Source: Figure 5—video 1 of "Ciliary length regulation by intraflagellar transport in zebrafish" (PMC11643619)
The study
The authors film intraflagellar transport (IFT), the carrying of material along cilia by motor-driven particles, in several organs of living zebrafish, and ask how it relates to the kind of cilium and its length.

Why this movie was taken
It is part of a knockdown test. Embryos carrying Tg(hsp70l:ift88-GFP) were injected with a lower dose of ift88 morpholino, to partly reduce the IFT protein Ift88. Heat shock turns on Ift88-GFP, which marks IFT particles (shown in grey). The view is of cilia of the ear crista (hair cells) in an anaesthetised larva, 3 days old in the matching figure. It is a single panel with no control beside it. Spinning-disc confocal, one focal plane, 200 ms exposures taken continuously; the printed clock runs from 0 to 47.76 s, about 0.24 s per distinct frame. The file seems to contain repeated frames. Scale bar probably 10 µm.

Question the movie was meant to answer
When Ift88 is partly reduced, how do Ift88-GFP particles move along crista cilia, in which directions and how fast?

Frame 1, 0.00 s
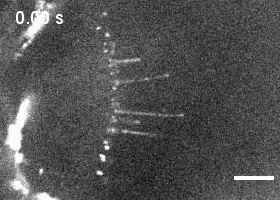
The hair cells of the ear crista each raise a long kinocilium from their apical surface into the fluid-filled ear lumen, where it helps couple fluid movement to the sensory hair bundle. Each cilium is built and maintained by IFT: in cilia generally, kinesin-2 carries trains from the base to the tip, where new axoneme is added, and dynein-2 brings them back. Ift88 belongs to the IFT-B complex of these trains, so Ift88-GFP reports where they are. The partial knockdown asks whether scarcer Ift88 changes how trains move, and whether any change goes with cilium length; without a control here, neither shortening nor slowing can be judged from this movie alone.

At the start, Ift88 is loaded along whole cilia. About five project from the epithelium, with Ift88-GFP along their shafts and brighter spots within them, probably trains, and at several distal ends, where trains may gather to turn around. The longest labelled stretch is about 17 µm if the bar is 10 µm; shorter ones, about 7 µm, may be shorter cilia or ones leaving the focal plane. The row of puncta along the apical surface is probably Ift88-GFP pooled at basal bodies, where trains assemble. The intense signal on the far side of the epithelium is of uncertain origin. Direction and speed need later frames.

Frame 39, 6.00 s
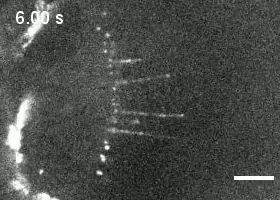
IFT runs in both directions along these cilia from the first seconds, while the axonemes themselves barely move. In the lowest cilium a bright train starts about 3 µm from the base and heads outward at about 0.7 µm/s, reaching roughly 7 µm by 6 s, while other trains come back to its base at about 1.2 to 1.3 µm/s. The longest and the second cilium from the top also carry inbound trains at about 1.0 to 1.9 µm/s, and the longest carries an outbound one at about 0.6 µm/s. Slower outward and faster return travel would fit two different motors, kinesin-2 and dynein-2, though neither is labelled here.

In the lowest cilium faint label appears roughly 5 µm beyond the brighter stretch by 6 s. Axoneme growth is far too slow for that, so trains have probably lit an existing distal segment, and its first apparent length was an underestimate.

The two longest cilia keep bright, fixed tips, suggesting an Ift88 tip pool where arriving trains wait before returning. In the uppermost cilium label gathers mid-shaft between 4 and 6 s. Basal puncta largely persist.

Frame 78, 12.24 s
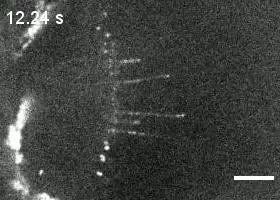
A train delivers Ift88 to the tip of the longest cilium and its tip pool grows. The subterminal peak seen at 6 s, about 12 µm from the base, travels outward at about 0.8 µm/s and merges into the tip region by about 10.5 s; the tip signal then rises by roughly a quarter even though the fluorophore is bleaching. The larger pool at 12.24 s therefore comes at least partly from arrival.

In the lowest cilium, the two mid-shaft peaks at 12.24 s belong to trains going opposite ways: the one nearer the base is inbound at about 1.3 to 1.4 µm/s and the outer one is outbound at about 0.7 µm/s. Its faint distal segment weakens and is barely visible again, as expected when an existing axoneme is lit only as trains pass, or lies slightly out of focus.

In the second cilium from the top, an inbound train nears the base at about 8 s, and a bright outbound one is then seen from about 2.5 µm out, moving at about 0.6 µm/s; whether any Ift88 passes from one to the other is not visible. Its tip pool holds. In mammalian primary cilia IFT runs at 0.3 to 0.7 µm/s (PMC4171540), so outward travel here is at the upper end of that range.

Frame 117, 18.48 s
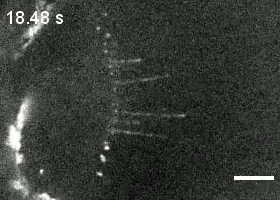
Neighbouring tip pools now move in opposite directions. The second cilium from the top loses about half of its tip signal between about 12.5 and 15 s, and the tip stays weak to 18.48 s, although faint label still marks its end, so the axoneme has not visibly shortened. Over the same seconds the longest cilium holds its strongest tip pool, which argues against bleaching or a field-wide focus shift. Trains leaving for the base are a plausible cause, but no train could be traced out of that tip at the time, and local tilt of the cilium could also do it.

Transport along the shafts continues both ways. In the longest cilium another train runs outward from about 9 to 13 µm at about 0.85 µm/s. In the second cilium the bright outbound train reaches about 8 µm at 17.5 s, where an inbound one becomes prominent. They may simply cross; a turnaround short of the tip is the alternative, but such reversals are very rare in Chlamydomonas (PMC5662288).

The lowest cilium shows weak label out to about 13 µm from its base as an outbound train passes along it, strengthening the case for a pre-existing distal axoneme. The uppermost cilium's label, concentrated mid-shaft earlier, is now brightest distally.

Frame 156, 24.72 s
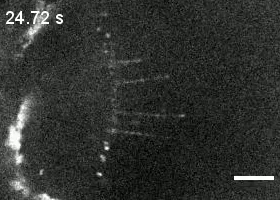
The longest cilium takes in another train and is then briefly short of new ones. The label that ran back from its tip at 18.48 s is a train still travelling outward at about 0.85 µm/s; it reaches the tip at about 20 to 21 s, which leaves a compact terminal spot by 23.5 to 24.7 s. Behind it, the proximal shaft falls to about half the distal signal between about 18 and 22 s, having started brighter than it, and is partly relit by 24 s. Sparse train entry would explain this, though a slight tilt of the proximal shaft could look similar. The tip pool itself begins to shrink after about 20 s.

Return traffic is clear elsewhere: a train in the lowest cilium runs in from about 10 µm at about 1.4 µm/s, and one in the second cilium from the top at about 1.2 µm/s.

The second cilium regains a small tip spot at about 24.5 s, well short of its former brightness. The short cilium between the longest and the lowest loses most of its tip spot between about 17 and 22 s. The uppermost becomes less distally weighted. Cell-body label has faded by about a third since the start, so bleaching contributes and dimming alone is not evidence of Ift88 leaving.

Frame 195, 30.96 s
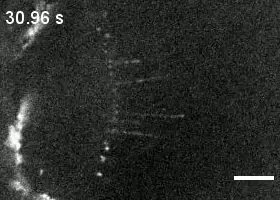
Trains keep running both ways in cilia of steady length, and each cilium's load varies on its own. In the second cilium from the top, the mid-shaft peak seen at 30.96 s is an outbound train that has travelled from near the base since about 25.5 s at about 0.6 µm/s. Its small tip spot of 24.7 s has faded meanwhile, so that delivery did not start a lasting refill. In the lowest cilium two outbound trains, one behind the other, are followed from about 28 s by an inbound one at about 1.3 µm/s, and label again reaches about 11 to 12 µm.

The longest cilium's tip pool shrinks, dipping at about 29 s and partly recovering by 31 s, while a separate patch of label sits a few micrometres short of the tip. Ift88 may be moving between that patch and the terminal spot, but focus could contribute. Its proximal shaft weakens again relative to the distal half at about 30 to 31 s, a second possible lull in train entry.

The uppermost cilium regains its distal emphasis as a patch of label shifts slowly outward.

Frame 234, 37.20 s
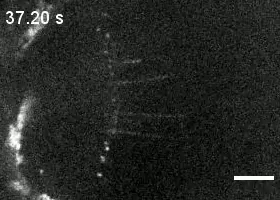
The last strong tip pool runs down. The longest cilium's terminal Ift88-GFP has been falling since about 20 s, and between about 35.0 and 35.8 s it drops by a further 40% to a low level that holds to 37.20 s. Faint label still reaches the same end, so the axoneme has not visibly shortened. Both long cilia therefore lose their tip pools, at different times. Trains returning to the base could explain the loss, though bleaching or slight tip tilt may contribute; basal puncta at the lower end of the epithelium stay bright, arguing against a field-wide focus shift.

Delivery to this cilium has not stopped: an outbound train moves from about 7 to 10 µm between 31.5 and 36 s at about 0.7 µm/s, and its proximal shaft, still weak at about 32 s, is partly relit by 35 s.

In the second cilium from the top an outbound train at about 0.9 µm/s accounts for the distal label regained by 37.20 s. In the lowest, an inbound train crosses from about 10.5 to 2.5 µm between 30.5 and 36 s at about 1.4 µm/s, one of the clearest returns in the recording, and its strongest label is then near the base. The uppermost stays distally weighted.

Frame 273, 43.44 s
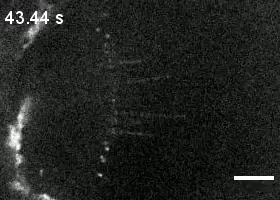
IFT is still carrying Ift88 in both directions, now at low levels close to the noise. In the longest cilium the terminal signal neither refills nor disappears: it stays weak and nearly constant from about 36 s, so the pool is depleted but not empty. An inbound train is traced at about 37 to 40 s from about 13 to 9.5 µm at roughly 1.3 µm/s; its path leads back to the tip about a second before that pool dropped, which supports departure toward the base although the exit itself was not seen. An outbound train passes about 10 to 12 µm between 39 and 42 s.

In the second cilium from the top the tip brightens at about 39 to 41 s, after outbound label reached its distal half, then weakens again. The shaft nearest its base dims from about 40 s, which fits a lull in train entry, or slight proximal tilt, and an outbound train leaves the region about 4 µm out at about 0.6 to 0.7 µm/s. In the uppermost cilium a patch of label reaches the distal end at about 40 s, after which the shaft is more evenly labelled. The lowest has flickering distal label, too brief to mean axoneme shortening.

Lower basal puncta persist, so focus there has held.

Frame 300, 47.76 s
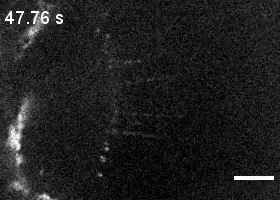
IFT is still running both ways when the recording ends, and the cilia keep their visible extents. Outbound trains are traced in the second cilium from the top, in the lowest and in the longest, at about 0.7 to 0.8 µm/s, and inbound ones in the longest and second cilia at about 1.1 to 1.5 µm/s. The speeds are thus much as at the start, although the trains are far dimmer. Gaps between short labelled stretches in the longest cilium at 47.76 s are probably separate trains on a sparsely loaded axoneme, but single views are now near the noise.

Bleaching accounts for much of the fading: cell-body label is down to about half. The longest cilium's shaft has fallen further, to about a quarter, so it probably also carries less Ift88 than at the start, or has tilted slightly out of focus; the second cilium's shaft has fallen only to about half.

The persistence of IFT suggests that the remaining Ift88, together with Ift88-GFP, supports transport in both directions. Whether knockdown changed speed or length still needs control cilia from matched larvae.

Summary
Crista hair cells maintain their kinocilia by IFT: in cilia generally, kinesin-2 carries trains to the tip and dynein-2 returns them. Ift88-GFP marks the trains and, probably, their supply at the basal bodies. About five cilia are labelled, the best-focused long ones over about 13 and 17 µm if the bar is 10 µm; the lowest, fading distally, can be followed faintly to nearly 20 µm. Throughout, trains travel outward and inward along each long shaft while the axonemes barely move and no cilium convincingly grows or shortens.

Tip pools, where trains probably turn around, change more slowly. The longest cilium's pool grows by about a quarter to a third between about 10 and 19 s after trains arrive, shrinks from about 20 s, drops sharply at 35.0–35.8 s, then stays low. The second cilium from the top loses about half of its tip signal at 12.5–15 s. The longest cilium's proximal shaft is depleted at about 18–22 s and again at 30–32 s, probably lulls in train entry. Cell-body label falls to about half by the end, so bleaching contributes to all fading.

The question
With Ift88 partly reduced, Ift88-GFP particles still move in both directions. Tracked through every distinct frame in the three longest cilia, outbound trains mostly run at about 0.6–0.8 µm/s and inbound ones at about 1.0–1.5 µm/s (medians about 0.65 and 1.25), if the bar is 10 µm. Clear examples are an outbound train in the longest cilium at 6–10.5 s and an inbound one in the lowest at 30.5–36 s.

Whether knockdown changed this is not settled. In the study's crista recording without knockdown, measured the same way, outbound trains run at about 0.5 µm/s and inbound at about 1.1–1.2 µm/s in cilia of about 24–29 µm. This larva's cilia look shorter, but its outward trains are not slower. That is one larva against one, with an assumed bar in each; the study's crista recordings from its mutant set, taken together, span about 0.3–0.9 µm/s outward. Matched controls and many larvae are needed.

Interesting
1. Neighbouring tip pools change independently: one halves at 12.5–15 s while the longest cilium's pool is at its highest, and the longest drops only at 35 s. Each cilium may set its own train arrival and release. Confidence is high for the timing, low for the cause, since tilt could contribute. In Chlamydomonas, trains split and mix at the tip before returning (PMC5662288). Test: volumetric imaging with an axonemal marker, and photobleaching of single tips.

2. The longest cilium's proximal shaft empties and relights while distal label persists. Trains may enter in bursts, perhaps more sparsely when Ift88 is limiting; in Chlamydomonas they queue at the base for release (PMC5451262). Confidence is moderate for the change, low for knockdown as its cause. Test: compare entry intervals in kymographs from control and knockdown cilia, with a second axonemal label.

3. Inbound trains move about twice as fast as outbound ones, here and in the recording without knockdown. In cultured mammalian kidney cells the two directions run at similar speeds, about 0.4–0.45 µm/s (PMC4171540), so the asymmetry may belong to these hair-cell cilia or to zebrafish. Confidence is high for the asymmetry, low for its origin. Test: track labelled kinesin-2 and dynein-2 in the same cilia.

